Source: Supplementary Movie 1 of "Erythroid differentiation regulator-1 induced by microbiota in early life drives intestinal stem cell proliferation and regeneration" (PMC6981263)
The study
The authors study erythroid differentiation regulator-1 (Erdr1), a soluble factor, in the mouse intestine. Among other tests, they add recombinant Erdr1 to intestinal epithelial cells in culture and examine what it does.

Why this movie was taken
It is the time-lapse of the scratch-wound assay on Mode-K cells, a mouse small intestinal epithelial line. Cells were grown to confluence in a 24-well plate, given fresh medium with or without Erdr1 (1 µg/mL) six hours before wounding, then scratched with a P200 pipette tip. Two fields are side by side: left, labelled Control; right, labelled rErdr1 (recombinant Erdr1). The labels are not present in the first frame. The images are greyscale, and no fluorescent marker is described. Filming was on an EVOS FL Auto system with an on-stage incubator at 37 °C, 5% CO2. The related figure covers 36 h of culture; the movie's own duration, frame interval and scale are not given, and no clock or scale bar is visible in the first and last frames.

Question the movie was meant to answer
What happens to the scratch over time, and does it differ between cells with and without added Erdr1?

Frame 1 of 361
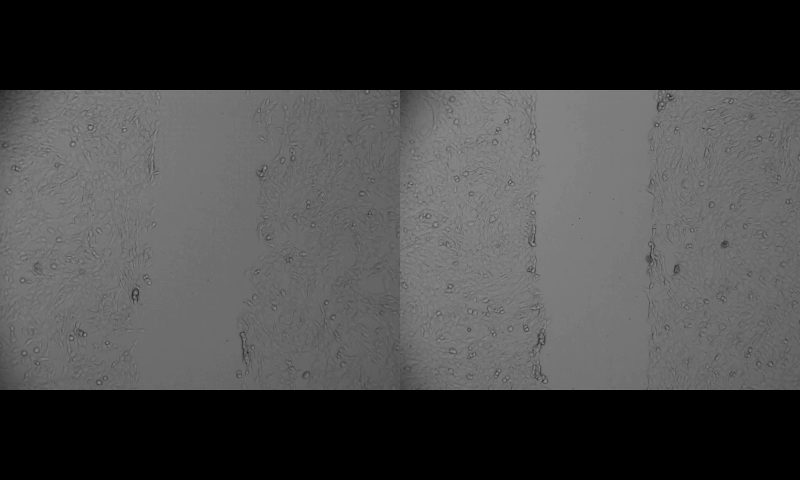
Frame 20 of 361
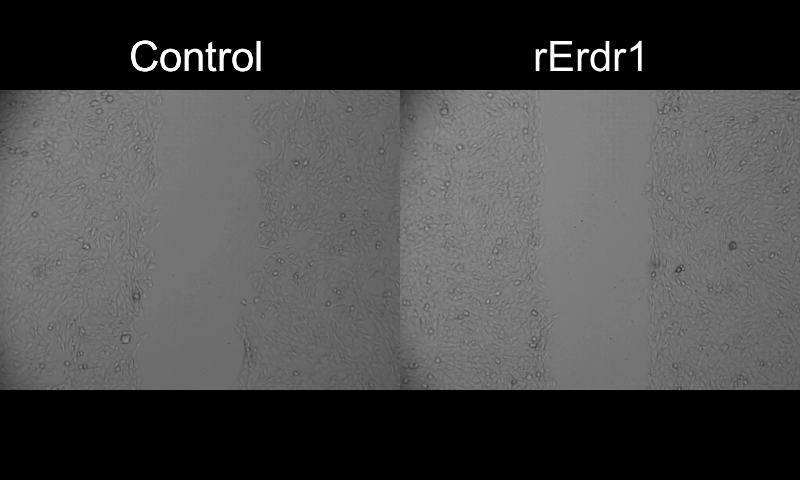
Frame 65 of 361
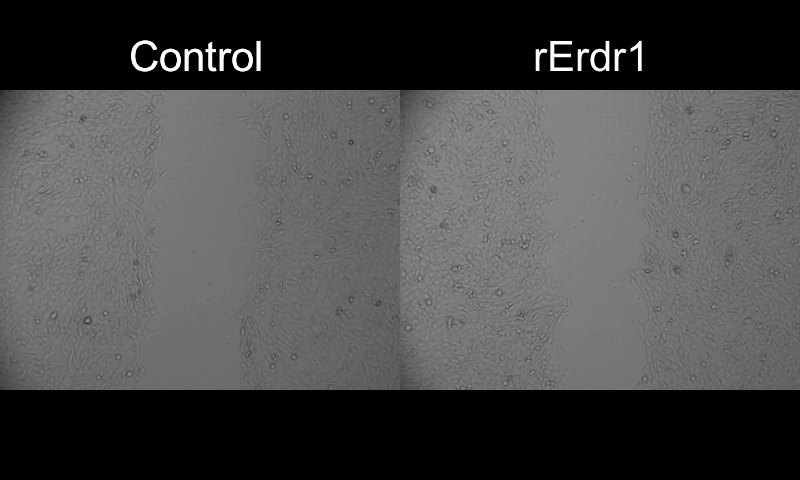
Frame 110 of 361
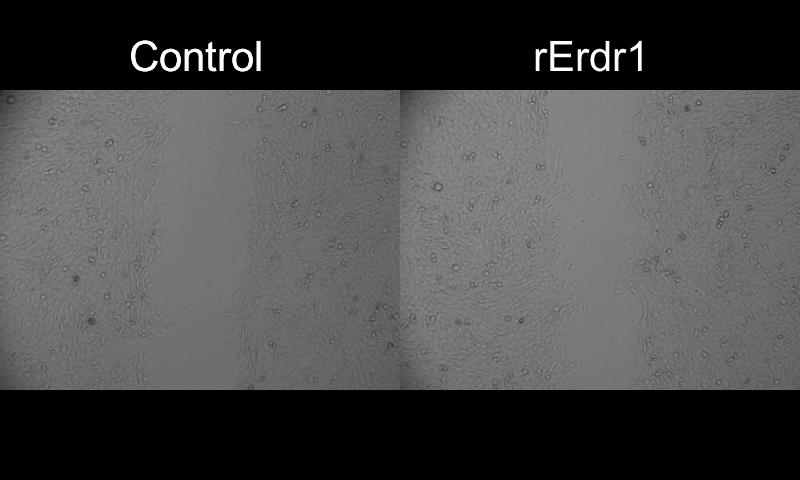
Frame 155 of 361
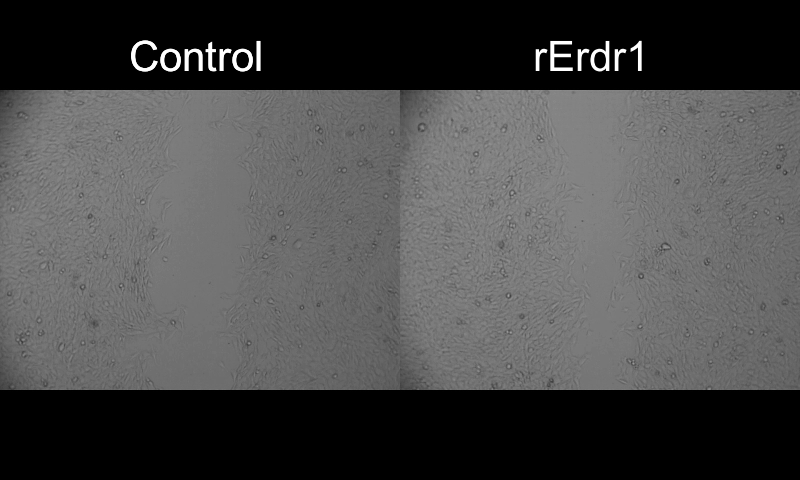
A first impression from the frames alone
Erdr1-treated edges leave the lag well before control edges. Seen: both gaps are still nearly full width at frame 20. By frame 65 the treated gap has lost about a fifth and control has barely moved; control only joins clearly by frame 110. Dark, bunched marginal ridges flatten mostly before a stretch advances, and the last control ridge goes late. Known: edge cells must respread and rebuild adhesions before crawling. Inference: Erdr1 may act first on edge recovery or the decision to start moving, rather than only on crawling speed. The treated wound is if anything slightly wider at the start, so a narrower starting gap does not explain the lead. Different scratch damage or cell density could.

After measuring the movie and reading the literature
Erdr1 wound closes faster; earlier start unproven
In this single pair of scratch wounds the Erdr1-treated gap is well ahead of the control early in the film, mostly because its edges advance roughly 1.7 to 2 times as fast; a somewhat earlier start may add to this, but one wound per condition cannot settle it.

When an epithelial sheet is scratched, margin cells respread and then crawl into the gap. The first reader saw the Erdr1-treated gap narrow while the control seemed stuck, and proposed that Erdr1 shortens this lag rather than only quickening the crawl. The decisive tests, replicate wounds with matched edges and density, cannot be run: the paper offers one movie with one wound per condition.

The early lead is seen. After reducing the file to 97 distinct images and registering both fields, both gaps were near full width at frame 20. By frame 65 the treated gap had lost 19% and the control 7.5%; by frame 110, 37% and 18%. Treated advance by frame 65 exceeded the control median in 11 or 12 of 12 stretches, depending on threshold. The treated gap was slightly wider at the start.

The lead is not a simple delay. An edge moving at half pace also looks late in stills. Shifting the treated curve in time failed to reproduce the control at three thresholds and in three time windows. Over the longest window the best match was the treated curve played at about 0.55 of its pace, so that start and advance stretch together. An artificial delay was recovered correctly, so the test could have found one.

A smaller difference in start is unresolved. In its favour, fitted onset was earlier in 9 of 12 treated stretches, the treated gap closed more already at frames 20-35 (5.5 against 1.9 pixels), and its speed advantage fell from 2.6-fold to 1.5-fold as the control accelerated. Against it, onset intervals reach or cross zero, only one of three thresholds gave p below 0.05, left margins started together, and cell flow near the edge at frames 20-35 was similar in a narrow strip and higher in control in a wide one. From frame 35 treated flow was higher in every setting.

Bunched ridges do not explain the lead: the treated wound began with at least as many, and their darkness did not significantly predict advance. One control stretch was ridged and late, as the reader saw.

The paper reports faster closure from a 36-hour endpoint in five wounds, with more cycling cells, and no onset or speed analysis in what I could open. Growth-factor effects on edge kinetics are known, for example HGF; Erdr1 is reported to inhibit migration in some cancer cells. Cause and mechanism remain untested here. What this movie shows is mainly the published closure effect, seen early.

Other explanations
1) Earlier release from lag as the main cause (the reader's idea), about 8%. For: hinge f22 vs f38; 9 of 12 stretches; more edge closure at f20-35; speed ratio falls from 2.6 to 1.5. Against: delay-only fits fail in every window; left margins start together; onset intervals reach or cross zero; flow near the edge at f20-35 does not favour Erdr1. As an added component, about 40%.
2) Edge damage or ridge differences, about 10% as main cause. For: one late ridged control stretch, weak negative trend in control. Against: the treated wound began with as much or more dark ridge and advanced faster.
3) Density, well position or other well-to-well difference, about 15%. For: one field per condition, no blinding. Crude bright-peak counts are alike at f1 (control 514/691, Erdr1 515/688, left/right) but higher in Erdr1 at f13 (530/720 vs 488/651), so density is not excluded.
4) Starting width, drift or segmentation artefact, about 2%. Widths differ by 2-4 px with Erdr1 wider; three thresholds agree; drift removed.
5) Proliferation. The paper shows more S, G2/M and Ki-67. Far-field flow towards the gap is about zero, so no sheet push is visible; otherwise untested. It is a mechanism for the pace difference rather than an alternative to it.

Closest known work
Nearest: PMC6981263 (source; opened). Same assay and same faster closure. Left as new: only the time course of one pair, with onset and speed separated.
PMC3435317 (opened, passages): HGF/SF changes speed and acceleration over time in brightfield wound movies, 6 untreated and 5 treated; different factor and cells.
PMC4109844 (opened, passages): waves of acceleration and directionality after wounding, amplified by HGF/SF; not Erdr1.
PMC3167843 (opened, passages): separates early edge spreading, free space and cell damage in epithelial sheets; bears on the proposed mechanism; not Erdr1.
PMC5187859 (opened, passages): review stating Erdr1 inhibits migration of melanoma and gastric cancer cells, the opposite direction.
PMC3795020 (opened, passages): Cdc42 or TCL inhibition slows corneal epithelial closure; not Erdr1.
PMC13290391 (abstract only): HB-EGF raises collective migration rate.

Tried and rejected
Delay-only model: rejected in all windows and thresholds. Amplitude-only: good to f110 but worse than stretched time to f178. My first reading of the flow, that control cells move before treated ones at f20-35, was dropped: it holds for 40 px strips but not 20 px strips, and the edge itself advances more in Erdr1 then. Ridge darkness as predictor: no significant relation. The Erdr1 left fit to f223 was discarded because segmentation breaks after about f193 as the gap splits; threshold 0.006 was discarded because it loses true gap. Real speeds are not given because frame interval and scale are unknown.

